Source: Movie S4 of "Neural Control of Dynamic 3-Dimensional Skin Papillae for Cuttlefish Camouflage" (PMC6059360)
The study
The authors examine how the cuttlefish Sepia officinalis controls its skin papillae (dermal bumps that change the skin's 3D texture), using nerve cuts, electrical stimulation, injection of neuroactive substances and muscle labelling. The skin also carries chromatophores, pigment sacs that are expanded by a radial array of muscles and have their own neural control.

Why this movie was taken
Fascicles of dermal nerves, lying within the basal layers of the skin, were stimulated electrically, and the skin was filmed close up. More than one fascicle was stimulated in turn. The view is in natural colour; no fluorescent marker is mentioned. The preparation is probably dissected skin, but the main text does not say so for this movie. The first frame is black. Many frames in the file are repeats. Stimulus settings, stimulus times, playback speed, frame interval and scale are not given in the material available.

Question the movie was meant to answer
Does the skin, including papillae and chromatophores, change when a dermal nerve fascicle is stimulated; if so, how, where and how quickly, and does the response depend on which fascicle is stimulated?

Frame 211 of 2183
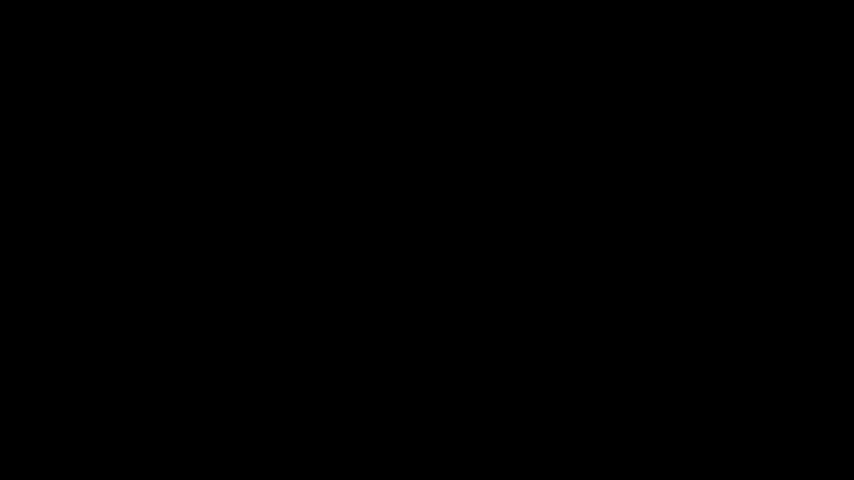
The skin of *Sepia officinalis* carries two muscular display systems that share the same thin sheet. Chromatophores change its colour: each is an elastic pigment sac ringed by radial muscles, which pull it into a broad disc when their motor axons fire, and the sac recoils when they relax. Papillae change its texture: dermal muscles squeeze and lift soft tissue into a bump, because muscle and connective tissue keep a nearly constant volume and must bulge upward when narrowed.

From other work, chromatophore motor neurons sit in the brain and their axons pass through the stellate ganglion without a synapse, whereas papilla motor neurons appear to have a relay in that ganglion. Glutamate excites both muscle sets, and papillae can stay raised long after their nerve drive stops.

The experiment drives fascicles of dermal nerve directly, bypassing the brain. If each fascicle serves its own patch, stimulating different ones should move different patches; if a fascicle carries both axon types, colour and relief should change together, perhaps with different speeds of relaxation.

The frame is essentially black and shows no skin, so the resting state of chromatophores and papillae cannot be judged yet, and darkness here says nothing about pigment expansion.

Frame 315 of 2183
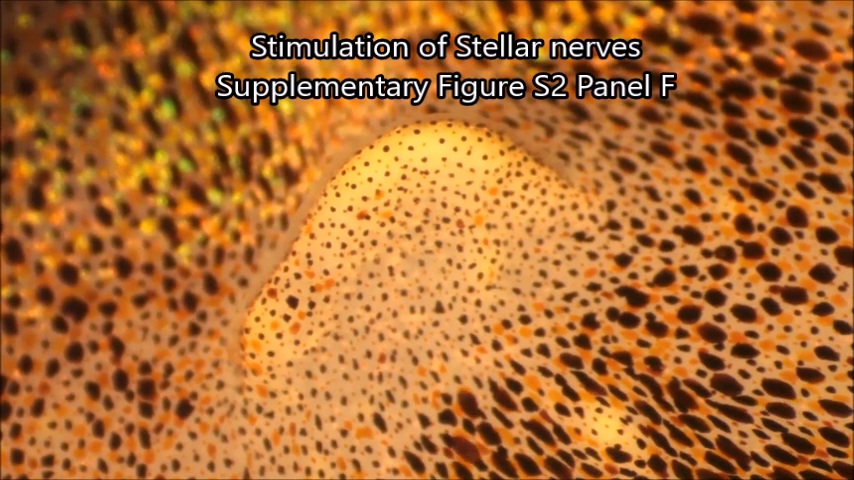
The skin is holding one patterned state, with a large pale mound, apparently a raised papilla, amid darker skin. Its sharp, overhanging edge against blurred skin behind suggests real relief, which its dermal muscles would produce by squeezing soft tissue upward. On the mound, brown chromatophores are small dots, so their radial muscles are probably relaxed and their sacs recoiled, exposing pale, probably reflective tissue beneath. Many brown sacs around it are much broader, consistent with stronger radial-muscle pull, although local differences in chromatophore size could contribute. Some are elongated, perhaps from uneven pull, stretched skin or oblique viewing.

This is live skin and a usable baseline: it has been in view for about a hundred frames and drifts by one or two percent of the field, while the pigmented share of each patch stays nearly constant. No coordinated chromatophore or papilla response appears. The broad sacs therefore carry a steady resting tension. The label names stellar nerves, which supply mantle skin from the stellate ganglion; the dermal fascicles are probably their branches. The papilla is raised before any response, so its relief here need not be evoked by the stimulus.

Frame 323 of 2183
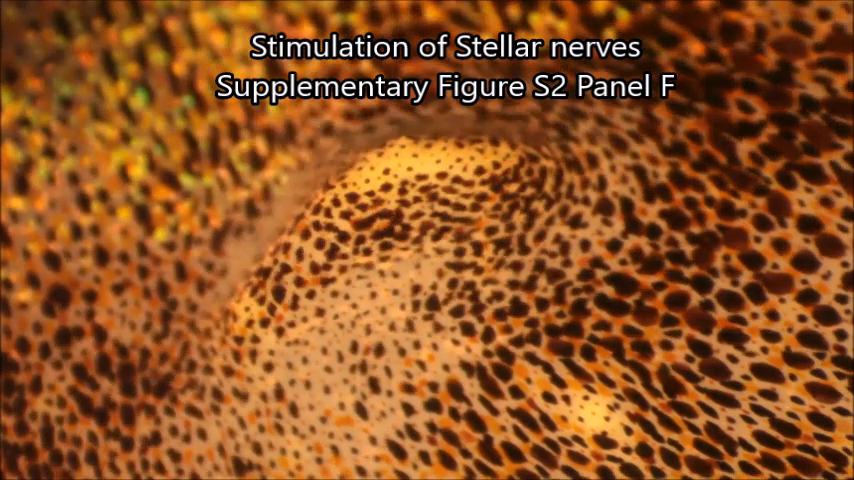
The chromatophores and the papilla respond almost together, probably to a stimulus reaching both muscle sets. Brown sacs on the mound's upper face and right flank swell from dots into crowded dark patches, and many in the skin to its left broaden too. Their radial muscles must have shortened within a few frames, fast enough for direct motor-axon drive, although the stimulus is unmarked. This supports the earlier reading that the mound's small sacs were relaxed rather than inherently small.

Recruitment is uneven: sacs along the crest, on the lower face and in the small pale patch nearby stay small, probably because their axons lie outside the driven fascicle or did not reach threshold.

The mound's crest also flattens and shifts, and sacs crowd into rows along it, suggesting that dermal muscle contraction is deforming or tilting the papilla. This oblique view cannot tell whether it rises or lowers. The response is still building: the pigmented share of the upper face has gone from almost nothing to about a quarter, with no plateau yet.

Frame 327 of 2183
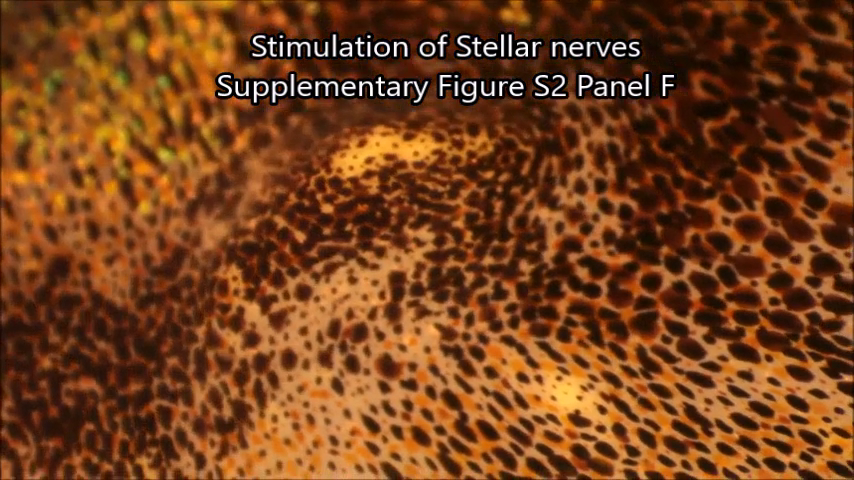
The stimulated skin recruits more chromatophores, and their radial muscles keep building tension. Brown sacs on the mound's upper face broaden until many nearly merge, covering roughly half of it, and those in the skin left of its base darken even more strongly. Successive pulses along the same axons would add up in this way, and so would recruitment of further axons; the movie does not separate them.

On the pale lower face, scattered sacs swell several-fold while immediate neighbours remain dots. This mosaic suggests interleaved motor units; in cuttlefish, single motor units span several chromatophores and can be scattered and overlapping (PMC13345625). It also corrects the earlier note: some lower-face sacs are reachable by this drive and were probably just not yet recruited. Sacs on the crest and in the nearby pale patch still barely respond.

The skin shifts as a whole, but the papilla's face also shortens by about a tenth between crest and lower skin compared with its state before the response, while the span along its base hardly changes. That is deformation beyond shared drift. Dermal muscle in or beneath the papilla could produce it, though a change of tilt could look the same.

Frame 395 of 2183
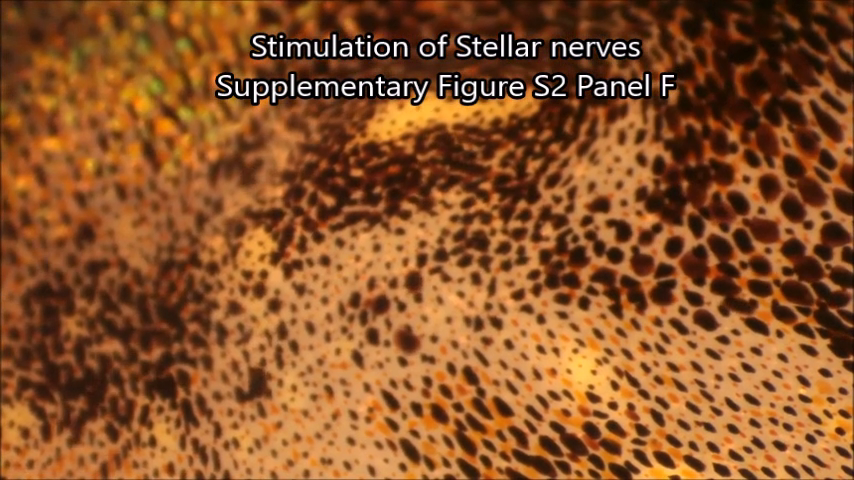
The chromatophores now let go selectively: radial muscles relax across much of the skin below and beside the papilla, while other groups stay contracted. Brown sacs there shrink into thin ovals or dots, and orange sacs recoil with them, exposing pale tissue between. Most of this happens early in the interval, then slows to a near plateau. In the skin below and to the papilla's right the relaxation goes well past the resting state: pigment covered almost half of that area before the response and now covers about an eighth. So this patch has lost tension it held at rest, and not just an evoked contraction. Loss of tonic drive is one explanation; another is release of serotonin, which retracts sacs in this species (PMC10030679). Neither is shown here.

The papilla's dark upper face, the large sacs beyond its right flank and a cluster below it stay expanded. A few broad sacs also persist among dots on the lower face, fitting separate motor units with unequal drive or relaxation.

The crest and nearby pale patch shift in roughly the same direction, so much of the mound's movement is probably whole-skin displacement. Its relief does not clearly collapse as these chromatophores relax.

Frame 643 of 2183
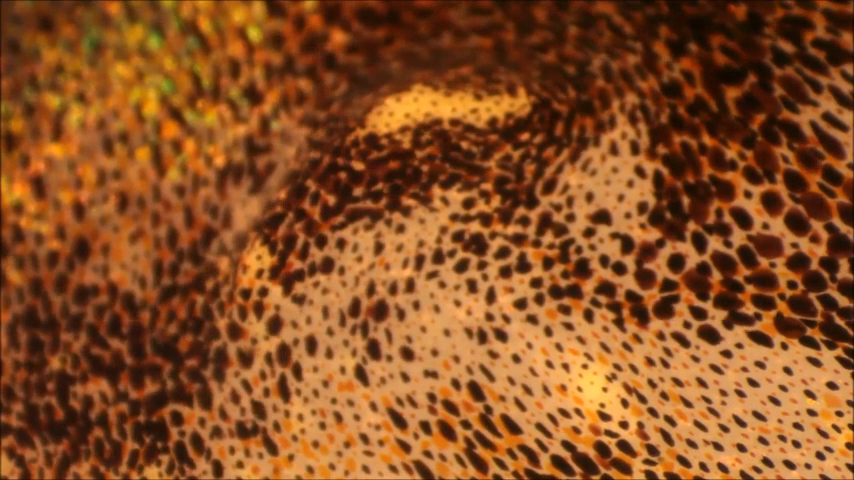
The papilla now seems to be reshaping slowly while most chromatophores hold their state, so relief and colour appear to run on different timescales. The mound's left shoulder gradually becomes a distinct edge, the small pale patch there narrows to a sliver, and sacs behind the crest crowd into compressed rows. Steepening or further rising through slow dermal-muscle contraction would explain this, with tissue squeezed upward, but tilt or refocusing could contribute because the mound slides back as a unit and neighbouring skin also sharpens.

The held colour is an active state. In the dark skin to the left, along the papilla's margin and beyond its right flank, the pigmented area flickers, with sacs widening and shrinking repeatedly about every 17 frames as sampled. In squid, electrical pulses to chromatophore nerves give twitches that sum into such flicker (PMC3069962), so pulsed motor drive is probably still arriving. Some orange sacs on the flank gradually widen, a modest new recruitment, while on the lower face some isolated broad sacs recoil late.

The crest's brown sacs remain tiny dots, so this region still seems to receive little effective chromatophore drive. The papilla's relief outlasts the earlier local chromatophore relaxation.

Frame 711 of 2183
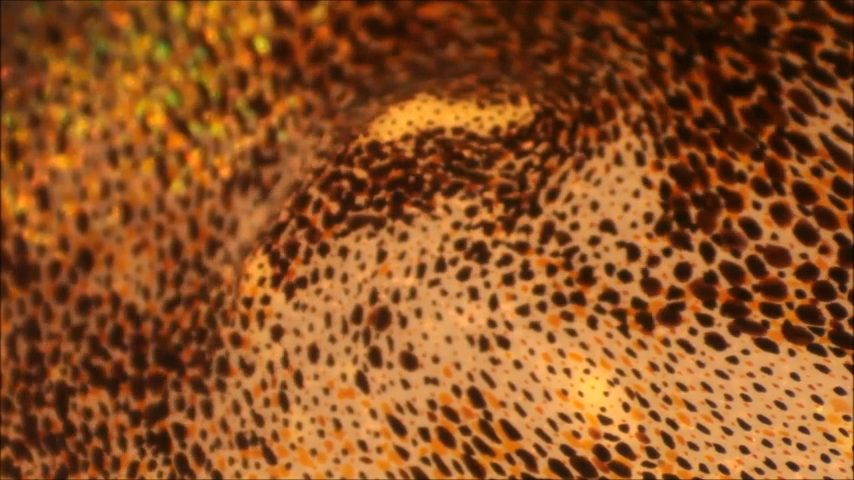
The system stays in a held state for most of this interval, then its chromatophores begin a modest, widespread relaxation in the last few frames. Brown sacs on the papilla's dark upper face, beyond its right flank and in the skin to its left all shrink a little, opening pale and orange gaps between them. Because separate patches loosen together, a shared fall in motor drive is more likely than local fatigue, though no stimulus marker confirms this. The change is partial: the flank sacs remain much broader than the dots on the crest.

During the plateau, sacs near the flank, in the left-hand skin and on the lower face briefly widen and recoil, some while their immediate neighbours hold still. In the patches that darkened at the onset these twitches recur as the flicker noted before, so they fit pulsed drive to separate motor units better than stray spontaneous firing. A truly isolated twitch could still come from the muscles' own activity.

The papilla's crest and shoulder keep their shape apart from a small whole-skin shift, so its relief does not visibly follow this chromatophore relaxation.

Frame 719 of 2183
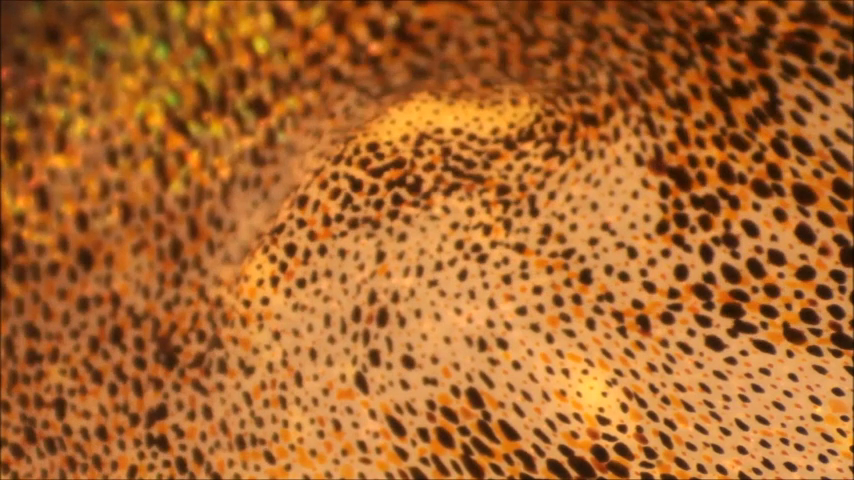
The chromatophore relaxation that had just begun now spreads and deepens over a few frames, fitting a shared fall in motor drive and passive recoil of the elastic sacs as their radial muscles let go. On the papilla's upper face, brown sacs that almost merged shrink into separate spots, and sacs in the skin to the left recoil as well. Those beyond the right flank also shrink but stay fairly broad, exposing orange sacs and pale tissue between them.

The elongated brown sacs in the cluster below the papilla remain expanded, so their motor units probably have a separate drive or relax more slowly. Whether the stimulus ended is still unmarked.

The papilla's crest and left shoulder lose some of their sharp edge, and their pale areas widen slightly. Its dermal muscles may be starting to relax, but recoiling marginal sacs or a small tilt could produce the same appearance. The mound itself clearly persists through this much faster colour change.

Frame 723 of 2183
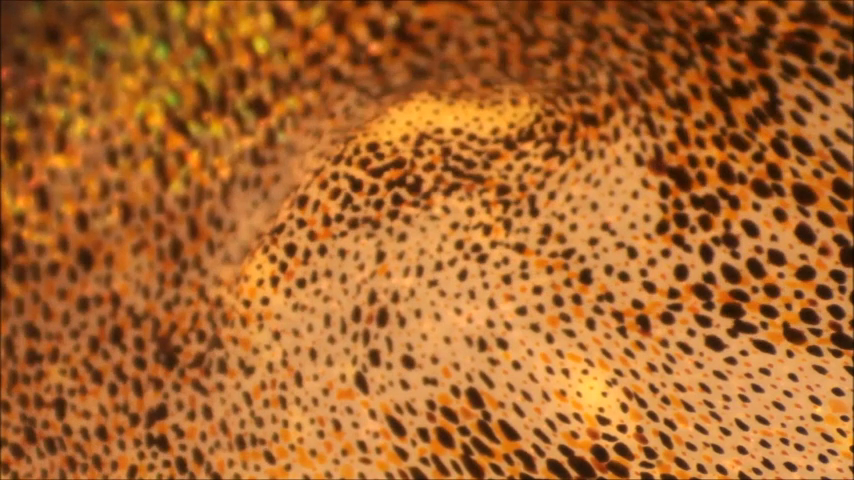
The chromatophores are almost certainly still relaxing through these four frames, although the two images show no difference. Around this moment the pigmented share of the papilla's upper face is falling steeply, from more than half to about a third within a few frames, and an elastic sac in mid-recoil would not stop dead across the whole field. Because even single sacs match in size and shape, the match is best read as a repeated image. It is therefore not a new steady tension, and it does not test whether the slight softening of the papilla's edge was the start of dermal-muscle relaxation.

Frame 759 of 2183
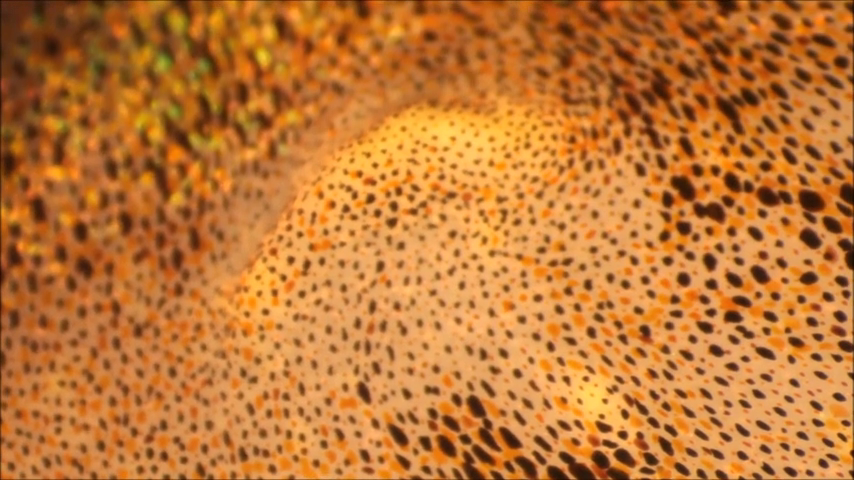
The chromatophores on the papilla complete most of their relaxation. On the upper face, crowded brown sacs recoil to separate dots, mostly in the first third of the interval, and then creep smaller. This fast-then-slow course fits radial muscles losing drive while the elastic sacs pull back, and it runs smoothly, without the earlier flicker. The skin to the left of the papilla pales in parallel, supporting a shared fall in motor drive. It overshoots, ending paler than before the response began, so its resting tension is depressed too.

Relaxation is still selective. Many sacs beyond the right flank shrink partly but a band stays broad, and the elongated cluster below barely changes, so these units probably keep separate drive or are tonically contracted. Orange sacs between the shrunken brown ones remain visible, so much of their prominence is probably unmasking.

The mound persists with a smoother, rounder crest. Dermal muscles may be easing, but recoil of marginal sacs explains much of the wider pale crest, and its small displacement is shared by the nearby pale patch.

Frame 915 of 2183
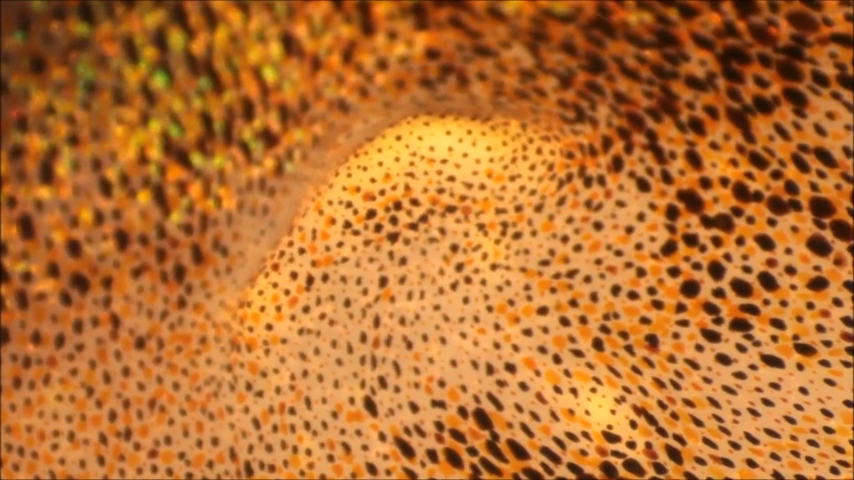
The chromatophores beyond the papilla's right flank slowly regain tension, reversing part of their earlier relaxation. Brown sacs there broaden throughout the interval, from covering about a sixth of the patch to about a quarter, without levelling off, and orange sacs among them widen too. Before the response they covered about a third, so this looks like resting tone recovering from a post-stimulus low. The gradual climb is unlike the abrupt step at the earlier onset, and the flicker seen under drive is absent, so a new nerve volley is unlikely. Residual axon firing or the muscles' own activity could supply the tone.

The response is regional. The crest's sacs remain dots, the elongated cluster below changes little and the skin below and right of the papilla stays pale, whereas the blurred skin behind the papilla darkens slightly. The upper face stays largely relaxed, so its earlier dark state has not been restored.

The papilla keeps its relief and its left margin becomes a cleaner, continuous edge, which weakens the suggestion that its dermal muscles were easing. Slow continued contraction would fit, but the whole skin also drifts, so tilt or focus may contribute.

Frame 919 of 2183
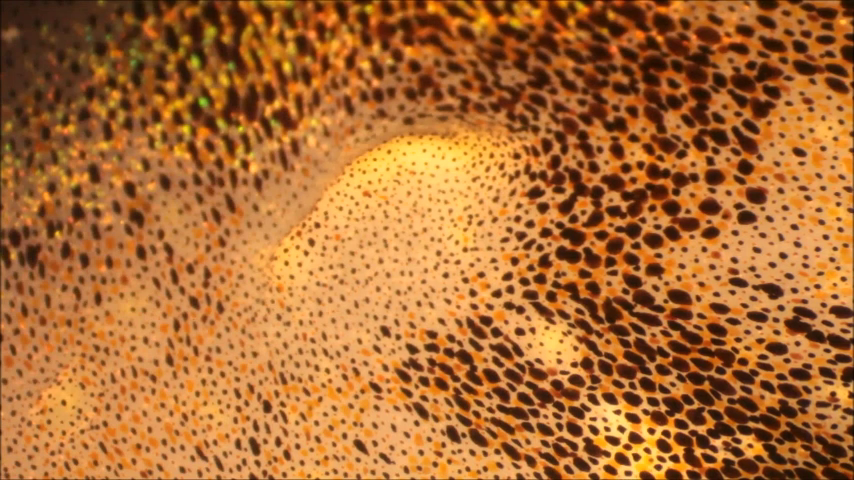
The skin is now in a different chromatophore state, but the whole field changes scale in one step, so this is probably a cut to another recording, perhaps the trial on a second fascicle. The jump therefore cannot be read as a fast muscle response. The crest, left shoulder and nearby pale patch keep their arrangement, so it is probably the same papilla seen in a wider field.

Brown sacs across the papilla's face are now small dots, including those on the upper face that darkened earlier, so their radial muscles are largely relaxed. A broad belt from the right flank to the skin below holds large, crowded sacs, while dots fill a pale area beyond it. Such sharp borders suggest territories with separate motor drive, whether tonic or evoked.

The papilla remains raised although its face is pale, consistent with separate control of relief and colour. Nothing visibly changes after the cut, so this is at best a starting state for the next test.

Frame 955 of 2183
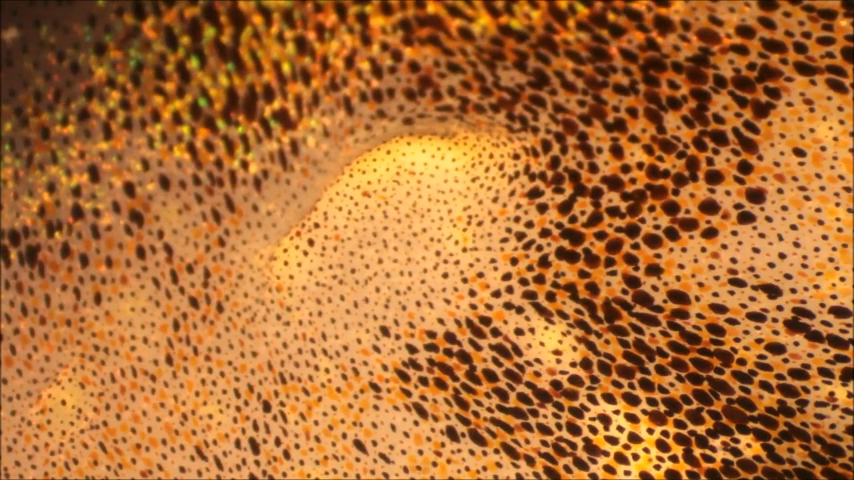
The skin holds a nearly steady state, which now looks like a usable baseline for the next test. In the belt from the papilla's right flank to the skin below, brown sacs stay broad and the border with the pale, dotted area beyond stays sharp, so their radial muscles are sustaining tension rather than responding to a new volley. Residual motor-axon firing, the muscles' own tonic activity or an after-effect of earlier stimulation could each explain this. Only slight size changes in scattered belt sacs and a tiny shared drift of the skin appear, neither amounting to a coordinated response.

Sacs on the papilla's face remain dots, and its crest and left margin keep their outline. The papilla therefore stays raised with no visible change in local chromatophore tension, probably through sustained dermal-muscle contraction, although passive tissue shape could contribute. Nothing here indicates that a second fascicle has yet been driven effectively.

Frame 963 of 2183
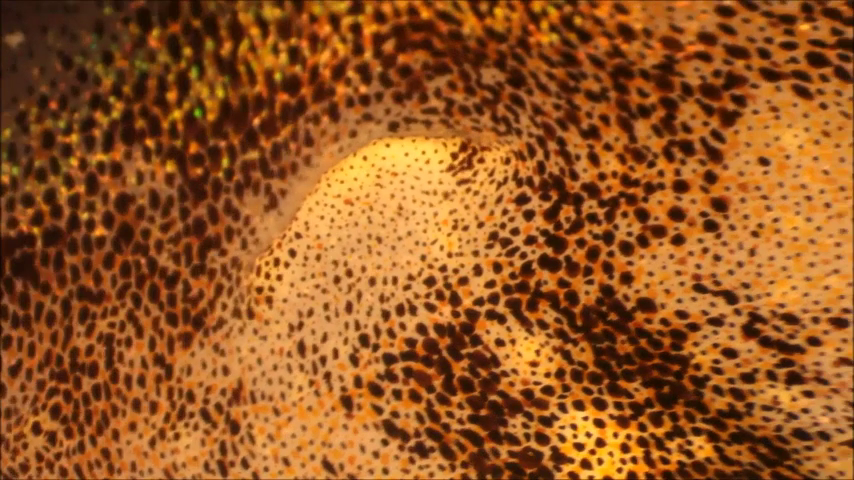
A new stimulus, probably through a different fascicle, now reaches both chromatophores and skin muscle. Brown sacs across the skin to the left of the papilla swell from dots or thin ovals into a dense dark field, going from under a tenth to more than half of the surface within a few frames, and those below the papilla and in the lower part of the belt broaden and crowd together. Orange sacs join in: in the pale area beyond the belt they spread into a wash while the brown sacs among them stay dots, so orange units there are driven apart from brown ones. In this species single motor neurons tend to supply chromatophores of one colour (PMC13345625). The tension is still rising, unlike the earlier slow tonic climb, so a motor volley is the likely cause.

Most sacs on the papilla's face stay small, including many that darkened in the first trial, although a compact group at the crest's right end expands. This different map supports separate, patchy fascicle territories.

The papilla also appears to tighten: its left margin sharpens while skin beyond the right flank moves toward it. Dermal muscles squeezing tissue upward would fit, as would broader skin or underlying muscle contraction. Skin farther right blurs, suggesting movement in depth, but added papilla height cannot be measured here.

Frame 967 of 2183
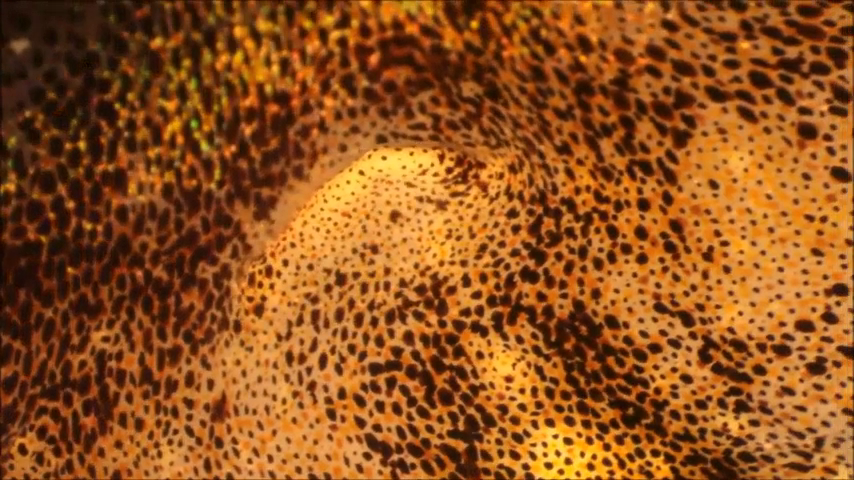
The driven skin keeps contracting: its muscles shorten the tissue across the papilla's right side while more chromatophores expand. Skin beyond the right flank travels toward the mound, whereas the left margin hardly moves, so this is real compression between them and not just whole-skin drift. Sacs on the upper face line up in tight rows and the crest narrows to a more angular ridge, as expected if dermal muscles squeeze and fold the surface, though a tilt away from the viewer could foreshorten it too. The previously rounded left margin straightens, so it no longer supports outward bulging.

Sacs left of the papilla broaden until many nearly merge, and a band across its lower face swells, so radial-muscle recruitment is still spreading. The upper face mostly keeps small sacs. In the belt, sacs are carried along and crowded without clear expansion, some even looking smaller, so their movement reflects muscle beneath or around them more than their own radial muscles. Contraction of the underlying mantle remains a possible contributor.

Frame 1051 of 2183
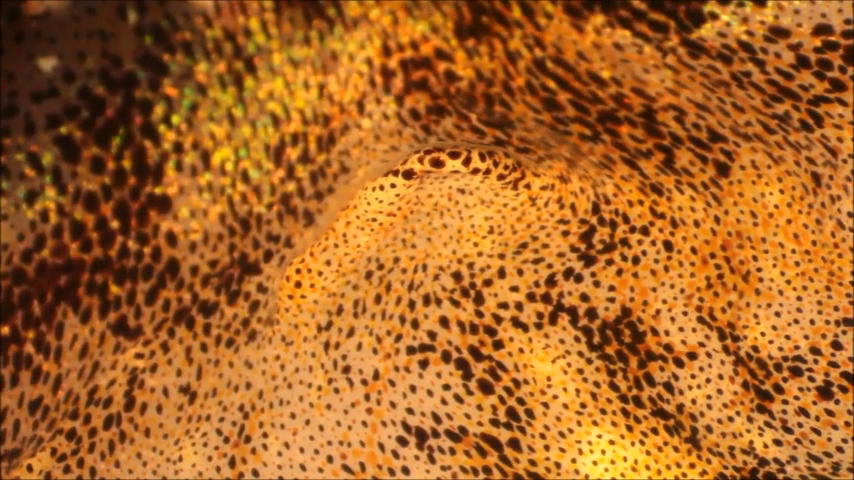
The chromatophores recruited by the last volley now let go while a separate set on the papilla's crest switches on. Brown sacs left of the papilla and across its lower face shrink mainly in the first third of the interval, opening gaps that show orange sacs and reflective tissue; many belt sacs also recoil. Falling motor drive with elastic recoil would explain this, though clusters in the belt and far left stay expanded.

Midway, the crest's sacs swell abruptly from dots into broad discs and mostly hold, with partial recoil at the left end. Their opposite timing points to separate motor units, driven by a new unmarked stimulus or by delayed or spontaneous firing. This corrects the earlier impression that the crest was unresponsive: its radial muscles can contract strongly.

The papilla stays raised but its crest becomes rounder. Margin, crest and belt move rightward together, so broader muscle relaxation or traction is likelier than papilla muscle alone.

